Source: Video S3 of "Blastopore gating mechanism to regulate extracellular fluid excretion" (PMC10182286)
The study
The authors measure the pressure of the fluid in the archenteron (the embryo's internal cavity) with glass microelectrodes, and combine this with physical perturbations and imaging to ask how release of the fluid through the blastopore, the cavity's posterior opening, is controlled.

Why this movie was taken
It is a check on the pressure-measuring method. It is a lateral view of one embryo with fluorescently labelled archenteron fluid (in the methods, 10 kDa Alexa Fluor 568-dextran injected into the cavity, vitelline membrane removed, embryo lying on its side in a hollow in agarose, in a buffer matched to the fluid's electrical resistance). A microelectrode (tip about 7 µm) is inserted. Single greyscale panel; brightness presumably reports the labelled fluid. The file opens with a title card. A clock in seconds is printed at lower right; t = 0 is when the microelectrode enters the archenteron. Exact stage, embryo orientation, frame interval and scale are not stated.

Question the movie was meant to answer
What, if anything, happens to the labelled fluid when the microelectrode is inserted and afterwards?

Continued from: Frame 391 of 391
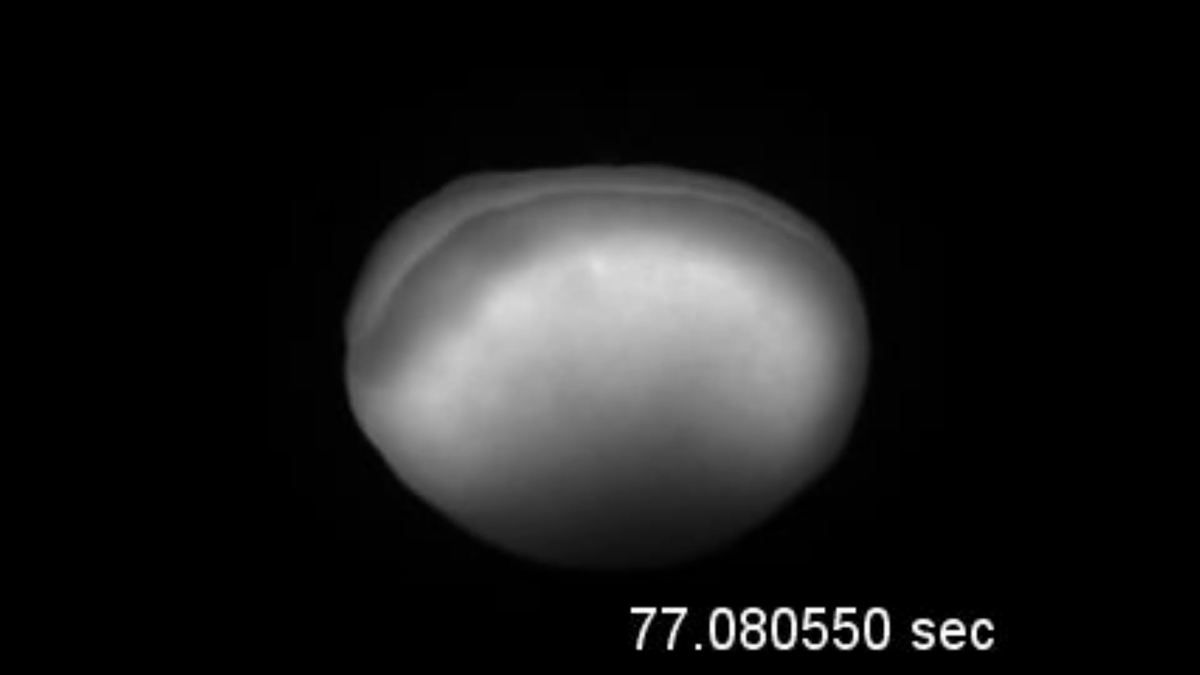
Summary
The archenteron is a fluid-filled cavity whose lining and surrounding tissue layers retain fluid, with the blastopore as its known outlet. Here the cavity holds dextran as a broad arch above probable yolky endoderm, steady before any disturbance. The tapered end is probably the head and the rounder end the blastopore side, because similar embryos in the study's other movies release fluid there. By frame 118, about 2 s before marked entry if frame spacing is constant, the microelectrode probably presses on the near flank from the dorsal side. The embryo slides ventrally, rolls and flattens by about 2%, and the tissue dimples around a bright contact spot. At 0 s the clock appears with recoil already under way, probably because the tip has broken through. Most of the remaining return is complete by 1.5 s, with a slower tail to about 4 s, but the body recovers less than half of its slide. From about 8 to 77 s it stays nearly still and no plume appears. From about 27–30 s the arch around the contact slowly dims, by about 7% at the end, while the rest of the cavity hardly changes. Tissue closely gripping the glass is the likely reason fluid is kept, but neither the grip nor the pressure is visible.

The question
No labelled fluid detectably leaves the embryo during insertion or for 77 s afterwards. The visible response is mainly mechanical: yielding (frames 118–125), recoil (126–127) and settling (by 154). Buffer beside the body and at both ends shows no plume before, during or after entry. The movie answers clearly for a large, visible leak, but only partly for leakage in general. The study's other movies show what release looks like: beads stream from a larger perforation, and dextran or injected dye leaves the rounder end when the blastopore opens. No such plume forms here, although those recordings differ in label, magnification and timescale. A faint leak toward the viewer could be hidden against the bright cavity. Slow seepage, dextran-free water loss and later release are untested, and this is one embryo.

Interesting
1. The loaded embryo releases no visible dextran although the push flattens it slightly. The blastopore may resist brief pressure rises, or the push may barely raise pressure. The absence of a plume is fairly certain, but the cause is not. Graded indentation with a blunt probe, while recording pressure from a second site and imaging an identified blastopore, would test this.

2. The rebound has fast and slow phases and stops short of the starting position. This could reflect tissue viscoelasticity, slip or friction in the agarose, electrode withdrawal, or the settled electrode holding the embryo. The timing and the shortfall are clear, but the mechanism is uncertain. Tracking the tip and repeating with different supports, or with actomyosin inhibited, would separate them.

3. The slow dimming is confined to a patch around the contact and comes with a dorsal creep of about 0.5% of body depth. Uniform bleaching or flicker should not spare the rest of the cavity. Wound-triggered contraction or thickening of tissue is a good candidate, since lysate from wounded Xenopus embryos makes their epithelia contract within 10–20 s (PMC12516192). Dilution around the tip, a slight tilt, or loss toward the viewer could also contribute. The local dimming is fairly certain; its cause is low confidence. Uninserted controls, side-view imaging and a membrane or myosin marker would test it.

